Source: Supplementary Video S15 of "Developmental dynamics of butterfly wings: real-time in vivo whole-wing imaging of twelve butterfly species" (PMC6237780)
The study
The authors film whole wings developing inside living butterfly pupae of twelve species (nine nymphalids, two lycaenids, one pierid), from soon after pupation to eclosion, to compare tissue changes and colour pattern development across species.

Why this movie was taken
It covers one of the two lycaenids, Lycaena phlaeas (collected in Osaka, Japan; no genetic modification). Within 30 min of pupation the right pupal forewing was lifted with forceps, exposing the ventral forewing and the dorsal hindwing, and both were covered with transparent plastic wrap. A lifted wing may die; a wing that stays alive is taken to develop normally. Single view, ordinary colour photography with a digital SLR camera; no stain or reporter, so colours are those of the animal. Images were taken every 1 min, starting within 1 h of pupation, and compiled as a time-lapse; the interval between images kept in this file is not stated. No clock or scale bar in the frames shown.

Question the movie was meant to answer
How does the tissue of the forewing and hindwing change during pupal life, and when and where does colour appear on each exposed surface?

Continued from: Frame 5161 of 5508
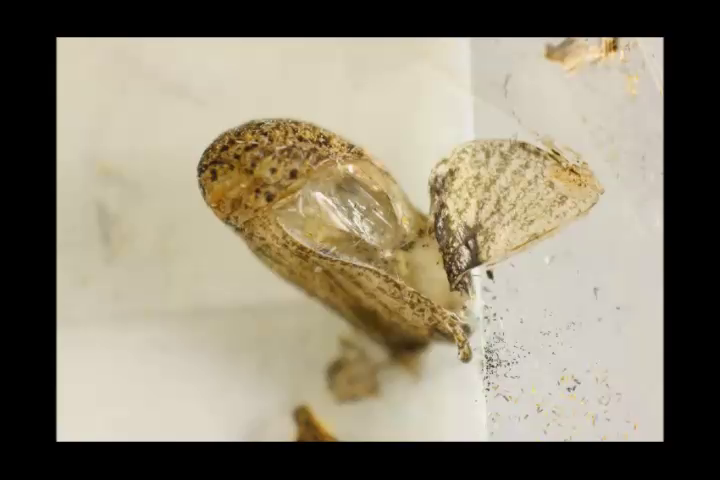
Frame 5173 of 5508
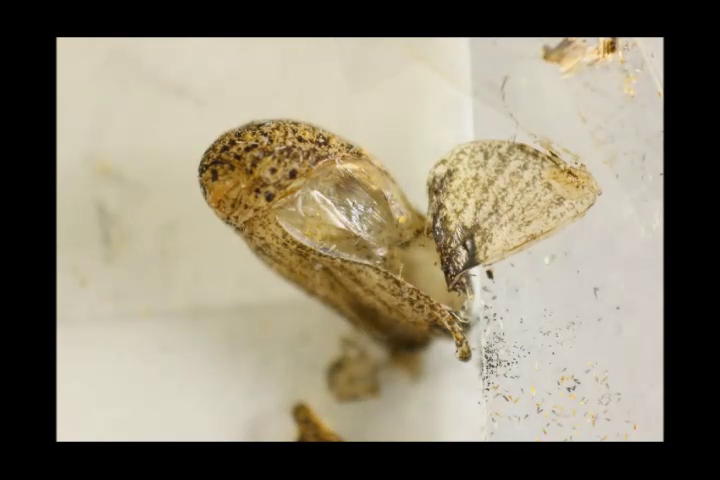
Nothing living remains in view, so the system has stopped changing: the shed pupal cuticle keeps its fleck pattern, its clear hindwing case and its broken head end. The tiny shift of the forewing case and head-end fragments is passive, as light, dry cuticle moves with air or the wrap, and the sharper detail is mostly video compression recovering after the abrupt change.

That detail does show fine pale threads and bright streaks in and near the hindwing case. Some may be shed tracheal linings, since in other insects the cuticle lining the larger tracheae is pulled out with the old skin at each moult, but creases in the thin membrane would look similar. The dark residue at the forewing case's base looks granular, which fits scales or dried fluid stuck there as the wing pulled free. The loose flecks nearby include separate dark and yellow-orange ones, as expected if each scale cell made mainly one pigment.

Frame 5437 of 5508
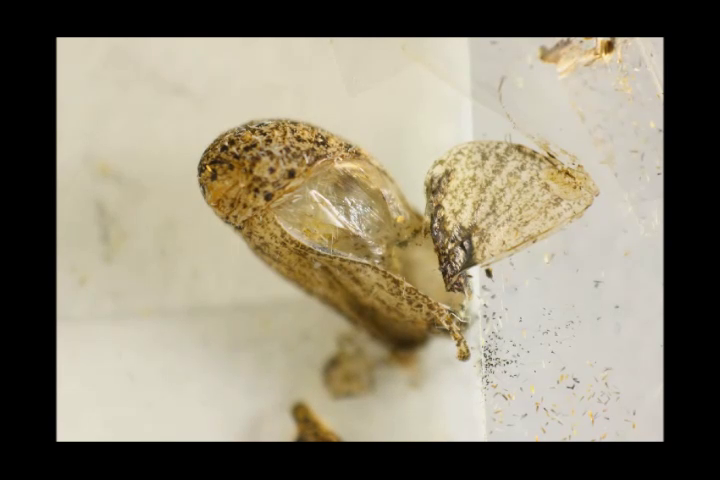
The empty pupal case is unchanged, as expected of cuticle with no living epidermis beneath it. Its rows of flecks, the clear hindwing case, the dark residue at the forewing case's base and the amber material at its tip all persist without spreading or darkening. Melanin and cross-linked cuticle proteins are chemically stable, so the pigment laid down soon after pupation outlasts the cells that provisioned it, whereas the adult pattern, carried in living tissue and its scales, left with the animal. The lack of further browning suggests that tanning chemistry has run its course, although slow oxidation would be hard to see here.

The forewing case drifts slightly along with the debris on the wrap beside it, so this is probably passive movement of the wrap or dry cuticle. The adult does not reappear, so wing expansion and the final fate of the lifted forewing remain unknown.

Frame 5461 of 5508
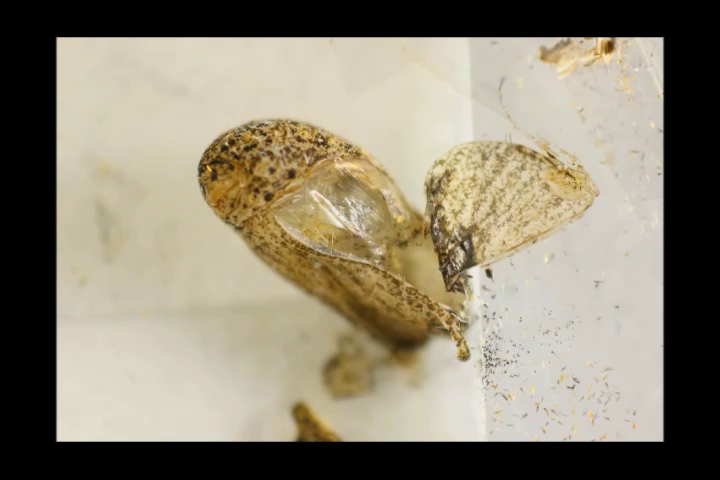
The shed pupal case did not visibly change, which is what inert cuticle should do once its epidermis has left inside the adult. The flecks, the clear hindwing case, the open head end and the dark residue at the forewing case's base all keep their form and tone. Slight differences in sharpness and brightness are no larger than ordinary frame-to-frame variation.

The thin hindwing case neither crumples nor collapses further, so any drying after emergence has probably slowed or finished, although this interval is too short to exclude gradual shrinkage. The loose dark and yellow-orange flecks, probably scales, also stay where they lie and keep their separate colours, consistent with pigment held within dead, cuticular scale cells. The adult stays out of view, so this stretch adds nothing about whether the lifted forewing expanded.

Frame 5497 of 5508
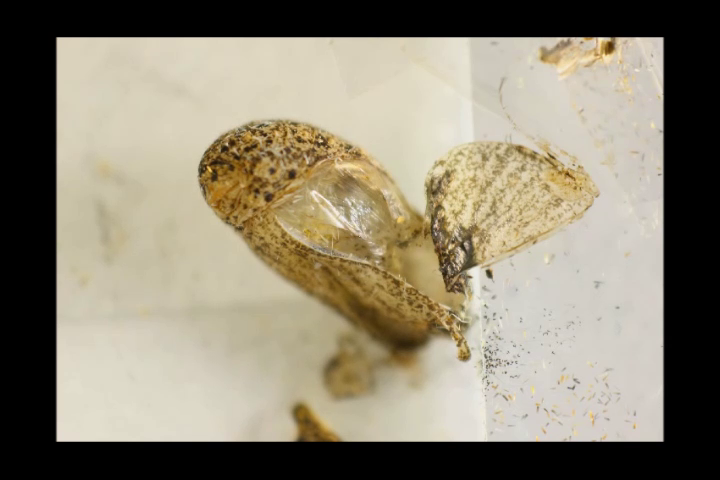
The shed pupal case again shows no visible change, as expected of cuticle whose epidermis left with the adult. Its flecks, the creases and bright threads of the clear hindwing case, the broken head end and the dark residue at the forewing case's base all hold their form and tone, and the small variations in brightness also affect the background, so they are not continued tanning or drying.

As the movie nears its end, the case preserves only the pupa's own pattern: melanin flecks where cuticle would normally face outward, and clear membrane where the forewing would have covered the hindwing. The adult pattern survives here only as loose dark and yellow-orange flecks, probably shed scales, which stay where they fell. The adult remains out of view, so the movie shows that both exposed surfaces formed colour, but not whether the lifted forewing later expanded or worked.

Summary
A pupal wing is a living double epithelium beneath shed-to-be cuticle. Its cells set the outline, grow scales, then colour them on position-specific schedules. There is no clock, but the room light brightens every 715 frames or so; if that is daily, one frame is about 2 minutes and this pupa took about 7 days. From about frame 25 the pupa tanned its cuticle and darkened flecks on normally outward-facing surfaces. The hindwing contracted in pulses from about frame 420, strongest near 870-1060 and ending near 1900. Its edge drew inward from about 1350, and two nested edges joined into one bright rim by about 1800. It whitened by 2161, paused around 2389, and whitened further by 3097, probably as scales built cuticle. The eye darkened between about 2900 and 3793. The forewing turned orange from about 4100 and then gained black spots. The hindwing melanised from spots between its veins (4417-4513), left an orange band (4609), and filled in its veins by 4813, while the forewing's border darkened between 4513 and 5077. The case lightened from body to hindwing to forewing (5050-5140), and the adult emerged between 5151 and 5161. The lifted forewing survived and formed its pattern.

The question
The movie answers the colour part clearly and the tissue part only partly. Adult colour appeared late on both surfaces. On the ventral forewing, orange arose along the leading edge and then between veins, followed by dark spots (by frame 4417) and last a dark border. On the dorsal hindwing, amber came first, then melanin in spots between veins (4513), merging around an orange-to-red submarginal band (4609), with veins and base last (4813). Earlier, the hindwing changed from translucent to milky to opaque while it pulsed, withdrew its edge and then held still, the order described in the lycaenid Zizeeria (PMC8320941). Individual scales, cells and epithelial layers are not resolved, so scale growth, apolysis and cell death are inferred. Pupal flecks obscured early forewing changes, but their gradual veiling while the body's flecks stayed sharp suggests tissue clouding in step with the hindwing; in Video S16, where the lifted forewing never coloured, the flecks stayed much sharper. Durations rest on the assumed daily light cycle.

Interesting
1. Pupal flecks formed on the lifted forewing and body but not on the hindwing or bordering flank, although all were uncovered. Epidermis probably provisions cuticle regionally before the moult. I am fairly confident, because the shed case kept this division. Mapping laccase2 and melanin-enzyme expression before pupation, and knocking them down, would test it.

2. The hindwing veins melanised after the spaces between them, leaving pale lines that later vanished. Vein signals may delay scale maturation or melanin enzymes. The order is clear, but its cause is a guess, and thicker vein cuticle could contribute. Staged wings could be stained for tyrosine hydroxylase and Dopa decarboxylase, then supplied with dopa to separate enzyme from substrate limits.

3. Before eclosion the ventral cases and abdomen lightened first, then the hindwing about 30 frames later, then the lifted forewing after another 30 or so. Air may replace moulting fluid under the old cuticle and spread outward to the lifted wing last. The order is clear and I am moderately sure of the cause, though drying or movement could contribute. Optical coherence tomography or micro-CT through this period, with humidity controlled, would show whether a gas layer forms and moves.

